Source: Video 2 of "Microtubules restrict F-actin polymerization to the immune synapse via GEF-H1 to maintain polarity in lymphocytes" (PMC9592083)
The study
The authors use a microfluidic chip that traps single oil droplets with single mouse B cells, film the contact in 3D, and test what the actin and microtubule cytoskeletons do in immune synapse formation.

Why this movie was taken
It is part of the basic description of the system, with no drug treatment mentioned. An IIA1.6 cell (mouse IgG+ B lymphoma line) meets an oil droplet carrying antigen, here F(ab')2 anti-mouse IgG, which binds the B cell receptor. The ligand is attached through fluorescent streptavidin, so the grey signal on the droplet reports the ligand; contrast appears inverted (darker = more signal). The blue line is the drawn outline of the cell's nucleus, to follow cell arrival; the rest of the cell is not shown. Single panel, spinning disk confocal; whether it is one plane or a projection is not stated. Stacks were taken every 30 s; the clock (min:s) runs from 00:00 to 29:30. The scale bar is unlabelled (5 µm in the matching figure).

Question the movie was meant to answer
How is the antigen signal distributed over the droplet surface during contact with a B cell, and does it change over time?

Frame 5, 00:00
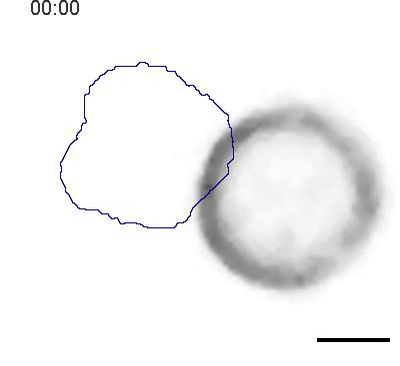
A B lymphoma cell is meeting an oil droplet that stands in for an antigen-bearing surface. F(ab')2 anti-mouse IgG, held on the droplet through fluorescent streptavidin, binds the IgG B cell receptor. In other B cell systems with mobile ligands, bound receptors cluster and signal, actin remodels to spread the cell and then drives receptor-antigen clusters inward, and antigen gathers at the centre of the synapse. A droplet surface can allow this if its ligands diffuse laterally, so the movie asks whether receptor binding and cell forces redistribute the ligand, and how fast.

The cell has already reached the droplet: its nucleus, lobed and about as wide as the droplet (roughly 12 µm), lies against it. The outline even crosses the antigen rim, which probably reflects projection or overlap in depth, since a nucleus cannot enter the oil. Antigen still coats the whole circumference, with no compact cluster. It is moderately denser along the cell-facing side and the adjoining lower rim, and weaker on parts of the far side. That bias could be the first ligand captured by receptors, but uneven coating or optics could also produce it, and one frame cannot separate these. The system therefore looks to be in early contact, before any central accumulation.

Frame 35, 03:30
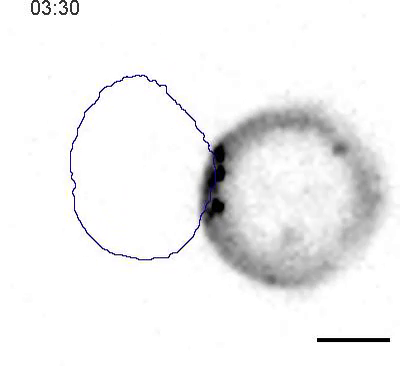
The B cell is now gathering antigen into clusters at its contact with the droplet, the first clear step of synapse assembly in this movie. Within 30 to 60 s, small puncta appear along the cell-facing arc. By 01:30 they form a dense band beside the nucleus, and by 03:30 a few compact clusters, each roughly 1 µm across, occupy about 5 µm of the contact. Puncta briefly reached further along the lower flank at 00:30 to 01:00, but the coating there does not become clearly paler afterwards, so the movie does not show whether those puncta slid inward or dispersed. The clusters have not merged into one centre.

Such local enrichment fits laterally mobile ligand being trapped and cross-linked by B cell receptors; actin-driven transport may help, but actin is not shown. Sharp spots on the rim elsewhere do not persist, although a faint patch emerges inside the rim, far from the contact, at 03:00 and is still there at 03:30. The rest of the droplet keeps its coating, so the reservoir is far from exhausted.

The nucleus has changed from lobed to a smooth oval with its broad side along the contact, possibly through cell spreading or rotation.

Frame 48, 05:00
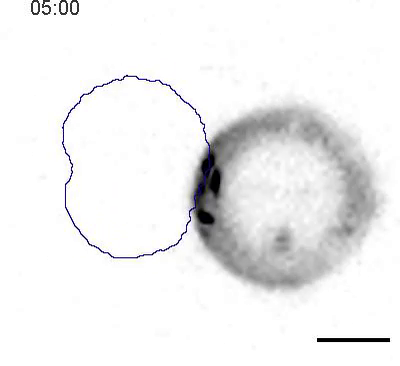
The B cell is holding its antigen clusters at the synapse and rearranging them, but is not yet drawing them into one centre. Their shapes and spacing change every 30 s: at 04:30 they lie close together in a chain that reaches down the lower contact and spans about 6 µm, then by 05:00 the span is back near 5 µm, with an elongated cluster nearly 2 µm long between two others and paler coating in the gap. Receptor-bound ligand is therefore probably still mobile, with clusters fusing, splitting or sliding under actin forces, although cluster identity cannot be followed reliably at this interval.

Away from the cell, a strong spot at 04:00 is not retained there, which fits local trapping by receptors. The faint patch inside the rim, however, keeps the same place on the droplet through 05:00. Long-lived ligand accumulation is therefore not confined to the contact, though none elsewhere becomes as strong.

The nucleus deepens a slight notch facing away from the droplet. Its return to a lobed outline suggests that the earlier smoothing was transient, perhaps rotation of an indented nucleus rather than lasting flattening. In lymphocytes the centrosome often lies by such an indentation, but it is not shown here.

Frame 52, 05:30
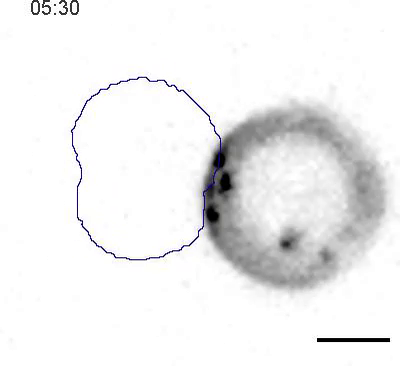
The B cell keeps its antigen in three separate clusters at the synapse, and these are becoming more compact without converging. The middle cluster shortens from about 1.7 µm to 1.3 µm and the one above it also rounds up, while the signal linking them along the nuclear edge thins. The outer two stay roughly 4 µm apart. Tighter receptor cross-linking or local actin forces could produce this, but so could loss of ligand from cluster edges or a change in depth, and the clusters are too saturated to tell whether ligand was gained or lost.

Cell and droplet shift together by about 0.6 µm. This shows that they stay together, but a displacement of the whole field would look the same, so it does not test the strength of the contact.

Away from the nucleus, a compact spot sharpens beside the patch that has been visible inside the rim since 03:00, and a second spot appears nearby. These may be ligand aggregates coming into focus, or clusters under cell membrane that is not shown; receptor trapping at the synapse need not be the only reason ligand accumulates.

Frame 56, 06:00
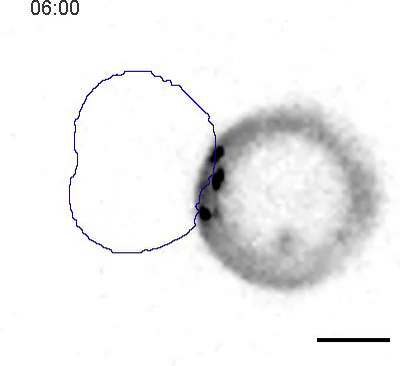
The B cell keeps its three antigen clusters stable at the synapse, still without drawing them together. The outer two remain about 4 µm apart, and the upper two move only a few tenths of a micrometre relative to the droplet. Cluster edges are cleaner: the tail below the lowest cluster and the fringe on the middle one have gone, perhaps absorbed by further receptor cross-linking, although dispersal or a depth change would look similar. The pair moves back by 0.3 to 0.4 µm, reversing most of its last shift. Such back-and-forth motion could be jitter of the field, so it says little about adhesion.

Away from the contact, the sharp spot of 05:30 is gone but the patch beside it remains as a smudge at the same place on the droplet as at 03:00 to 05:00. It is probably one ligand accumulation whose sharpness varies with focus, so persistence alone does not distinguish receptor-held clusters from aggregates elsewhere.

The nuclear notch facing away from the droplet becomes slightly shallower, too small a change to show centrosome or nuclear repositioning.

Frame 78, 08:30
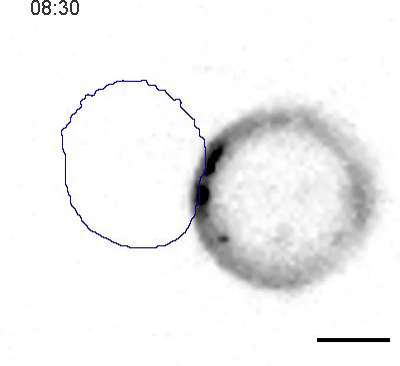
The B cell is now drawing its antigen together, going from three clusters to two, so the stability at 06:00 was only a pause. The lowest cluster first shrinks to about half a micrometre, then clusters fill the gap as a near-continuous chain at 07:30. By 08:30 a single rounded body of about 1.5 µm lies between where the middle and lowest clusters sat 30 s earlier, suggesting that they fused. The upper cluster is an elongated body about 2.3 µm long that has moved roughly 0.7 µm along the droplet toward the others, and the outer cluster centres are now roughly 2.6 µm apart, down from 4 µm. Movement from both ends cannot come from whole-droplet rotation; inward actomyosin transport or receptor cross-linking probably can explain it, though a depth change remains possible.

A spot appears on the lower flank at 08:00, and one sits about 2 µm nearer the contact at 08:30. It could be the same ligand cluster travelling inward or a new one.

The nuclear notch flickers and fades, leaving an oval, again perhaps through rotation.

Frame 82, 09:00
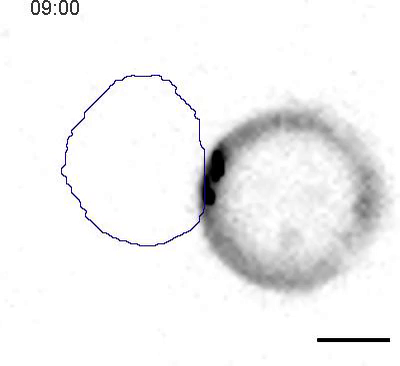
The B cell continues to bring its antigen together, and the two remaining clusters now nearly touch. Their centres come from about 2.6 to 2.0 µm apart, the whole accumulation shortens from about 4.6 to 3.8 µm, and the lower cluster extends a tongue along the nuclear edge that closes most of the pale gap. Relative to the droplet, the upper cluster moves toward the lower one and the lower shifts slightly the other way. Convergence from both sides fits receptor-bound ligand being pulled inward or cross-linked, and whole-droplet rotation alone would not produce it. Saturation still hides whether more ligand is being captured.

The lower-flank spot from 08:30 has gone, or left only a trace. It could have dispersed, left focus or joined the synapse, so its inward travel remains unsupported.

The droplet moves about 0.5 µm away from the cell while the near face of the nucleus hardly moves and straightens along the contact. Antigen stays concentrated there, suggesting that adhesion persists, while the nucleus tapers on its far side, perhaps through rotation.

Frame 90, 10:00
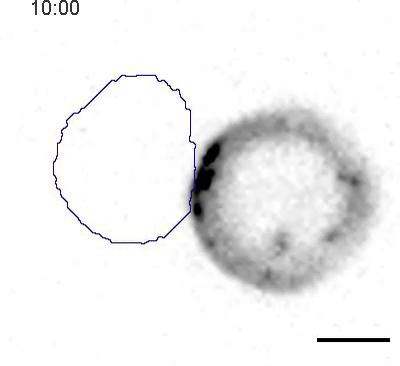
The B cell has not completed the merger that looked close at 09:00; its synapse again holds three antigen clusters, now spread over about 5 µm. By 09:30 the two main clusters form an almost continuous, internally divided body about 3.5 µm long, with a small separate cluster below it. By 10:00 the body is split by a narrow cleft, its two parts about 2 µm apart, and the small cluster has become more compact. The span has widened partly because this third cluster appeared. It may have broken off the lower main cluster, been newly captured by receptors, or come into focus. Convergence is thus partial and probably reversible, and 09:00 was not a lasting step toward one centre.

Both main clusters also shift the same way around the droplet by roughly 1 µm. The patch inside the rim away from the contact keeps its place meanwhile, so the clusters probably slid over the surface rather than riding on a rolling droplet.

Several faint spots emerge away from the contact as that patch brightens and the coating looks thicker, so a changed focal depth probably reveals at least some of them. They remain far weaker than the synaptic clusters.

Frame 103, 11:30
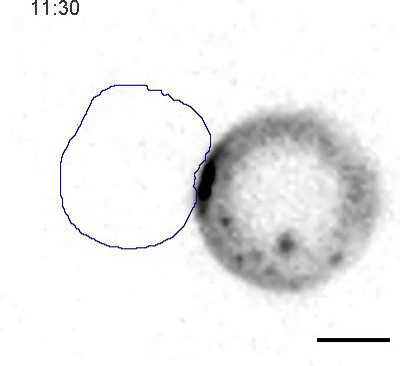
The B cell has concentrated its antigen from a broken chain into a single elongated body at the synapse. The chain stays about 4.5 to 5 µm long through 11:00, with the lower cluster fading at 10:30 before a rod-like segment appears there. By 11:30 its strongest part has shortened to about 3 µm, without a visible cleft, though weaker signal at both ends still extends the whole to about 4.5 µm. Inward transport or further receptor cross-linking could explain this, but ligand loss from the tips or tilt could too, and earlier mergers reversed.

The nucleus rounds up and briefly separates from the droplet by about half a micrometre, then returns with a notch facing the antigen. It may have rotated an existing indentation toward the synapse; pressing against the droplet could also indent it. The centrosome is not visible.

The patch away from the contact, present at the same place since 03:00, strengthens without approaching the synapse. The coating looks thicker and other spots sharpen at the same time, so focus rather than ligand gain may explain its brightening.

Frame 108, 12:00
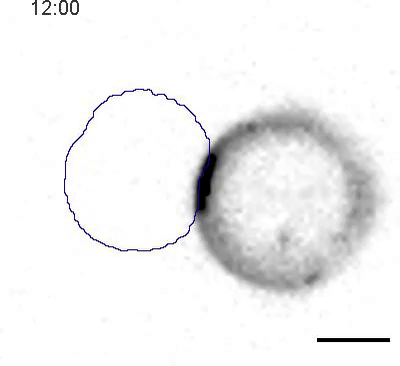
The B cell keeps its antigen in one continuous synaptic body. Its strong core lengthens from about 3 to nearly 4 µm and becomes slightly thinner along the contact, while the full extent, weak ends included, falls slightly from about 4.5 to 4 µm. The weaker signal at both ends has therefore probably joined the main body or been lost, and the ligand need not have spread outward. The clusters have not separated again.

A depth change is a strong alternative. The spots away from the contact fade or vanish together, the long-lived patch drops to a trace at its usual place, other spots appear on the rim, and the droplet's coating looks thinner and sharper, as if a different level were imaged. Weakening of that patch therefore does not show that its ligand dispersed.

The nucleus opens its antigen-facing notch into a broad, very shallow concavity that follows the contact. The indentation still faces the synapse, so the rotation suggested at 11:30 is neither confirmed nor reversed; moulding of a soft nucleus against the droplet would look the same.

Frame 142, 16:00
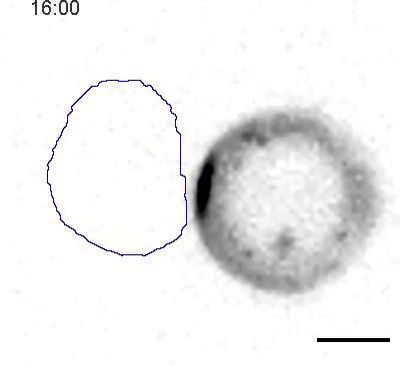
The B cell has gathered its antigen into one lasting synaptic body while its nucleus backs away. The merger at 12:00 fails first: the body thins into two linked clusters at 12:30, and a small lower cluster is still set apart at 13:00. The parts rejoin at 13:30, and from 14:00 to 16:00 the body stays continuous, about 4 µm long, and ends as a smooth, tapered plaque. This is roughly a quarter shorter than the 5 µm or more of separate clusters seen up to 08:00. Receptor cross-linking and local actin forces probably fuse the clusters, but length hardly falls within this interval, so this is consolidation rather than shrinkage to a point. A faint patch away from the contact stays nearly fixed, arguing against rolling.

Between 13:00 and 14:00 the nucleus retreats by about 1 µm while droplet and plaque stay put, so this is probably movement within the cell. Until 12:30 its outline mostly overlapped or touched the rim; now a gap of about 1 µm separates it from the plaque. A concavity faces the antigen from 13:30 to 15:30, then flattens, which supports the rotation idea. In a companion control cell with a labelled centrosome, the centrosome lies in such a gap beside a nucleus facing the droplet with a flattened or indented side, so docking is plausible, but no membrane or centrosome is marked here.

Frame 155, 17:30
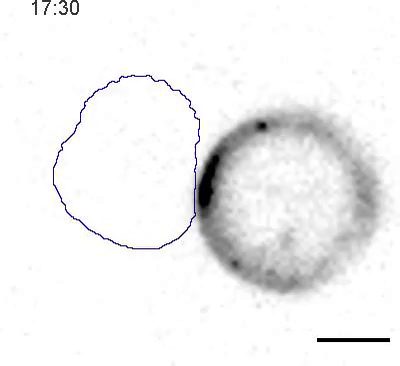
The B cell keeps its antigen in one synaptic plaque while its nucleus partly returns to the contact. The gap stays near 1 µm at 16:30, when the nucleus is indented on both its antigen-facing and far sides. By 17:00 its lower part touches the rim beside the plaque and the near face is flatter, while a clearer indentation faces away; beside the upper plaque a gap of about 0.7 µm remains through 17:30. The retreat is therefore only partly reversed, and the remaining space could still hold centrosome or organelles. Rotation or squeezing of a soft nucleus could move it this way, but neither cytoskeleton nor membrane is shown.

The plaque remains continuous, about 4 µm long, and becomes thicker at its lower end. Receptor cross-linking probably maintains it, without contraction to a point.

Outside the synapse, a spot appears on the lower flank at 16:30, a stronger one lies about 2 µm from the plaque at 17:00, and a weaker one sits farther away at 17:30, when another strong spot appears on the opposite flank. One mobile ligand aggregate wandering over the droplet could explain the first three, as could different spots changing focus, so capture by the synapse is not shown.

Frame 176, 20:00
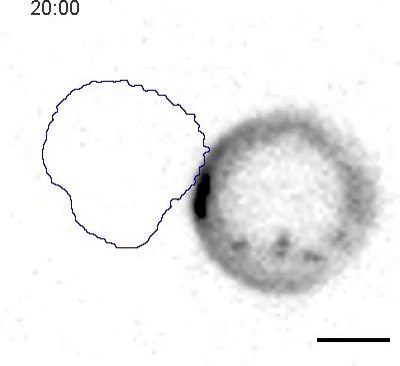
The B cell is now compacting its single antigen plaque, which falls from nearly 4 µm at 18:30 to about 3.3 µm by 19:00 and about 3 µm by 20:00. Unlike the brief shortening at 11:30, this lasts at least a minute. The 16:00 view of consolidation without shrinkage therefore needs softening, although the plaque is still elongated. Most of the loss is at its upper end, while the lower end moves slightly the other way along the droplet. Receptor cross-linking and actomyosin pulling probably contribute, but ligand loss or a depth change could too, and saturation hides the amount. A weak patch elsewhere on the droplet stays nearly fixed, arguing against rolling as the main cause.

The nucleus smooths at 18:30, then tapers and becomes pear-shaped, waisted on both sides. Its broad lobe rests above the plaque, leaving a gap beside the plaque's lower half. Nuclear rotation or cytoskeletal squeezing could cause this; the gap might hold centrosome or organelles, none of which is shown.

The sharp rim spots of 17:30 do not last, so capture by the synapse remains unsupported.

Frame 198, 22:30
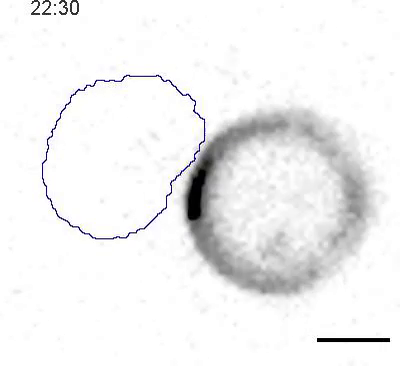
The B cell maintains a single antigen plaque but does not keep compacting it. The plaque relaxes from about 3 µm at 20:00 to roughly 3.5 µm by 21:00 and stays near that length apart from weak fringes at its ends, so the compaction in the last note was not lasting. Continuity, rather than length, has been the stable feature since 14:00. Receptor cross-linking probably holds the ligand together while local cytoskeletal forces reshape it, though tilt or depth could alter its apparent length.

The nucleus becomes sharply waisted at 21:00, then fills out to an oval by 22:00, with a shallow dent facing the plaque at 22:30. Its upper part stays against the droplet while a gap persists beside the lower plaque. Rotation or squeezing fits, and centrosome or organelles could occupy the gap, but none is marked.

A strong spot on the lower flank at 22:00 lies about 3 µm from the plaque and is gone 30 s later without visible plaque growth, so inward capture remains unsupported.

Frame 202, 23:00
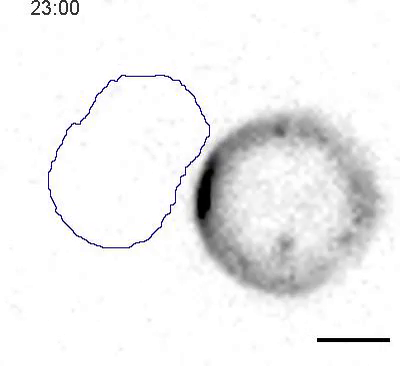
The B cell keeps its antigen in one continuous plaque while its nucleus changes shape again, which suggests that the clustered ligand is more stable than the cell body behind it. The plaque stays near 3.5 to 4 µm long, with its ends more tapered and weaker signal beyond both. This supports maintenance by receptor cross-linking, with neither further contraction nor dispersal.

In 30 s the nucleus goes from a broad oval to a longer, two-lobed form, waisted on both its droplet-facing and far sides, much like the shape at 21:00. The recurrence fits a lobed nucleus rotating in and out of view, or being squeezed by the cytoskeleton, rather than stable repositioning. Cell and droplet shift the same way by roughly half a micrometre, nearly cancelling the shift of the previous 30 s, so this may be jitter of the whole field and does not itself show adhesion. The gap beside the lower plaque persists.

A diffuse ligand patch away from the synapse sharpens but stays nearly fixed on the droplet, arguing against rolling. It appears inside the rim, so it probably lies on the curved surface above or below focus.

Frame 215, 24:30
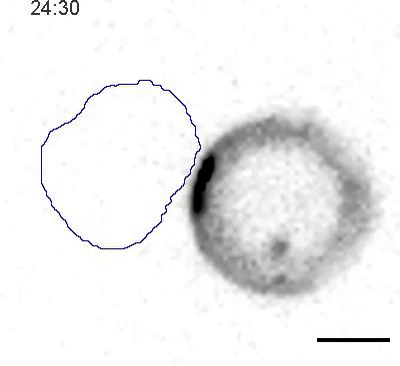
The B cell keeps its antigen in one continuous plaque and fills out its upper end, where the weak fringe seen at 23:00 becomes strong. The plaque lengthens from about 3.5 to just over 4 µm by 23:30, then stays at 4 µm or slightly more, with blunter ends. Receptors may be trapping more ligand there, or clustered ligand may be spreading within the contact. A small tilt could also do this, and saturation hides any gain. Either way, the synapse has not resumed compaction toward a point.

The nucleus passes from two lobes through a smoother oval at 24:00 to a shorter form with a broad dent facing away from the droplet. This supports reversible rotation or squeezing, not stable repositioning. The gap beside the lower plaque persists, still without a marker to identify its contents.

The ligand patch away from the synapse strengthens, nearly fades at 24:00 and returns at almost the same place on the droplet. It is probably one aggregate changing focus, so disappearance of other spots need not mean dispersal or capture. Its fixed position again argues against rolling.

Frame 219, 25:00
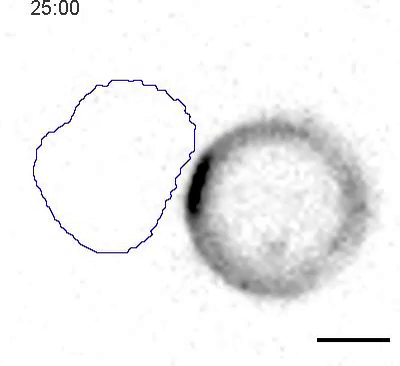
The B cell keeps its antigen in one continuous plaque of about 4 µm, so the lengthening seen at 23:30 has now lasted 90 s. The plaque's slight mid-length narrowing is gone, while its upper end tapers again. This fits receptor cross-linking maintaining one patch while its edges exchange ligand or shift slightly, with no renewed contraction toward a point.

The nucleus keeps the dent on its far side, now more sharply stepped, and its droplet-facing side straightens. It moves about 0.3 µm away while the droplet moves only about 0.1 µm, so the gap along the plaque widens slightly. The change is within the cell's usual nuclear movements and the plaque is not disturbed. Nothing marks what fills the gap.

The ligand patch away from the synapse fades to a trace near its earlier place, as at 24:00, which again suggests a focus change. The rim spot beside it disappears and a smaller one appears about 2 µm nearer the plaque, still about 6 µm away. This could be a moving aggregate or a different one, so inward capture remains unsupported.

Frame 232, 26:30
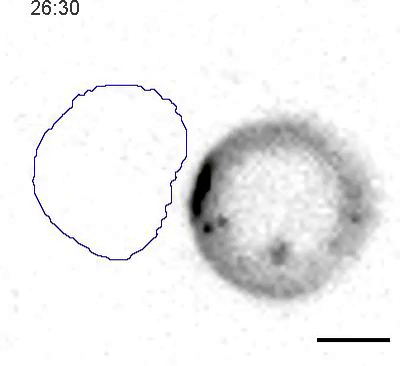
The B cell shortens its single antigen plaque again while its nucleus backs off slightly. The plaque is still about 4.2 µm at 25:30, falls to about 3.6 µm by 26:00 and stays there, with a slightly broader middle. Receptor cross-linking and actomyosin pulling could do this, but the plaque has reverted from similar lengths before.

A ligand spot on the lower flank, about 4.5 µm from the plaque at 26:00, may have moved inward: at 26:30 a compact, strong spot lies only about 1 µm away, with a weaker one beside it. This is the most suggestive sign of inward transport so far, needing roughly 0.1 µm/s. However, the fixed patch and a far-side spot sharpen together as the coating looks thicker, so a focus change could reveal separate aggregates, and fusion is not seen.

The nucleus loses its far dent by 25:30, widens the gap by about half a micrometre, and develops a shallow concavity facing the plaque by 26:00. Rotation or squeezing fits; centrosome docking remains unmarked.

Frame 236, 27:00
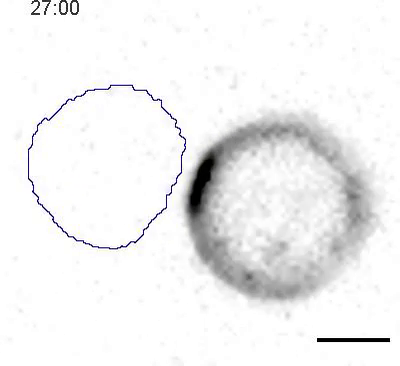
The B cell holds its single antigen plaque, but the ligand spot that seemed about to join it is gone without visible fusion. The plaque stays about 3.5 to 4 µm long and does not grow toward the spot's former position; its lower end instead fades into a soft fringe. Saturation could hide a small addition, but the weaker neighbouring spot and the far-side spot vanish too, the fixed patch fades to a trace, and the coating looks thinner. A focus change is therefore the simpler explanation, and the inward transport suggested at 26:30 loses support. A faint spot on the lower flank, more than 5 µm from the plaque, is probably another aggregate.

The nucleus loses its plaque-facing concavity and rounds up, shortening by about 0.8 µm at its lower end, while the gap beside the plaque remains. That concavity was thus transient, again fitting rotation or elastic recoil of a squeezed nucleus better than stable centrosome docking, though imaging depth could also alter the outline.

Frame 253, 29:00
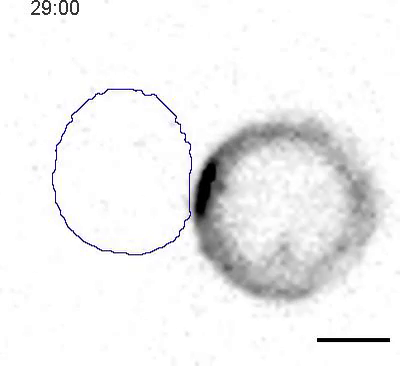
The B cell keeps its antigen in one plaque while its nucleus shifts against the synapse, largely closing the gap beside the plaque's lower half that had persisted since about 20:00. The plaque dips to about 3.4 µm at 28:00 but returns to nearly 4 µm, so receptor cross-linking still maintains it without net contraction. The nucleus reaches the upper plaque by 27:30, straightens along the contact by 28:30 and narrows by about 1 µm. As its lower part meets the contact, a gap of about 1 to 1.5 µm opens beside the upper plaque, so the space has moved from one end to the other rather than vanished. Rotation fits this best, though spreading or squeezing could also do it, and what fills the space is not marked.

A ligand spot lies about 3.5 µm below the plaque at 28:00, and a weaker one sits just under its lower end at 28:30, then is gone by 29:00. A faint knob now touches the droplet-facing side of the plaque, perhaps an aggregate arriving on the curved surface. The fixed patch stays visible, although more diffuse at 29:00, so focus change alone explains this less easily than at 27:00. But several spots appear at once, the strongest far down the flank at 28:30, and fusion is unseen, so inward capture remains unproven.

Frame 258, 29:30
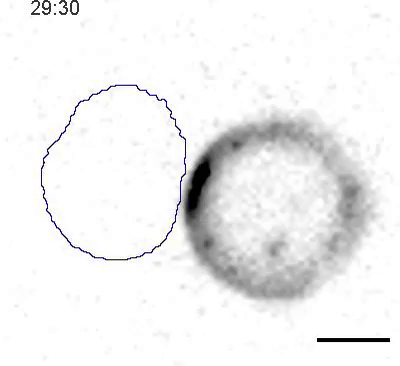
The B cell ends the movie holding its antigen in one continuous plaque at the synapse, still about 4 µm long and tapered, so receptor cross-linking probably maintains it without contraction to a point. Droplet and nucleus move the same way by about half a micrometre, roughly undoing their last shift, so this may be jitter of the field; the better sign of adhesion is that the plaque has stayed beside the cell throughout.

The faint knob at 29:00 is gone without visible plaque growth, so its arrival at the synapse remains unsupported. Two spots now flank the plaque, each about 2 µm from an end. The lower one could be the spot seen about 4 µm away at 29:00 moving inward, but a weak trace remains near that earlier position, so it may be a separate aggregate. The fixed patch barely shifts on the droplet, again arguing against rolling.

The nucleus lengthens slightly, regains a far-side dent and bends gently on its near face, leaving about half a micrometre to the plaque. Overall, clusters formed within minutes and became one lasting plaque from 14:00, while the coating elsewhere persisted; the nucleus, pressed to the contact until 12:30, has since mostly stood off from it.

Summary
The B cell turns a fairly even antigen coating into one lasting local accumulation at its contact with the droplet. F(ab')2 anti-IgG binds its B cell receptor, and laterally mobile ligand is probably trapped and cross-linked there. Actin-driven transport may help, as when B lymphoma cells gather antigen on other cells [PMC6591008], but actin is not shown. At 00:00 the nucleus already lies against a droplet coated all round, moderately denser on the cell-facing side. Puncta form within a minute, and by 03:30 compact clusters span about 5 µm of the contact. They rearrange, draw together from both ends at 08:30–09:00, separate again by 10:00, and join and thin repeatedly until 13:00. From 14:00 a single continuous plaque persists to 29:30. It fluctuates between about 3 and 4 µm, roughly a quarter shorter on average than the early clusters' span, without shrinking to a point. The nucleus changes position too: its outline presses against or overlaps the rim until 12:30, retreats by about 1 µm between 13:00 and 14:00, and afterwards mostly stands off from the plaque, with partial returns. Its dents come and go. The plaque stays beside the cell throughout, suggesting sustained adhesion; small joint shifts of cell and droplet could be field jitter.

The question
The antigen signal changes from a broad, slightly uneven coat (00:00) to strong enrichment at the B cell contact. It is divided between clusters at 08:30 and forms one elongated plaque at 16:00, 24:30 and 29:30. Clustering begins within a minute, but lasting consolidation takes about 14 minutes. The rest of the droplet stays coated at a similar displayed level, with only smaller patches and transient spots. The movie answers clearly where antigen becomes enriched and when, for this cell. It answers only partly how antigen is redistributed: saturation hides the amount gathered, depth is uncertain, fusion of distant spots is never seen, and no ligand-free or non-binding control is shown.

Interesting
1. The antigen plaque outlasts repeated shortening but never becomes a point, whereas many B lymphoma cells on antigen-bearing cells gather antigen into one or two central clusters within about 10 min [PMC6591008]. Cross-linking may hold the plaque together while inward force is balanced or limited by crowding. A side view of a disc-like central cluster could also look like a plaque. Its persistence is clear; the cause is a guess. Unsaturated 3D imaging with labelled receptor and actin, with and without myosin II inhibition, could test this.

2. The nucleus draws back from the contact at about the time the clusters become one plaque, and often turns a concave or straight side to it. In companion control cells from this study, a dented or flattened side of the nucleus comes to face the droplet across a gap, and where the centrosome is labelled it sits there. The retreat is clear here; centrosome docking is a plausible guess, and squeezing or partial detachment remains possible. 3D nuclear imaging with centrosome and membrane markers, plus microtubule or dynein perturbation, could separate these.

3. A weak ligand patch away from the synapse stays at nearly the same place on the droplet from 03:00 to 29:30, while flank spots come and go. Its brightness rises and falls with the apparent thickness of the coating, so focus probably explains most of its flicker. Some ligand may be poorly mobile and escape capture; I am fairly sure of the position, unsure of the cause. Photobleaching recovery, cell-free droplets and faster volumetric tracking could test this.

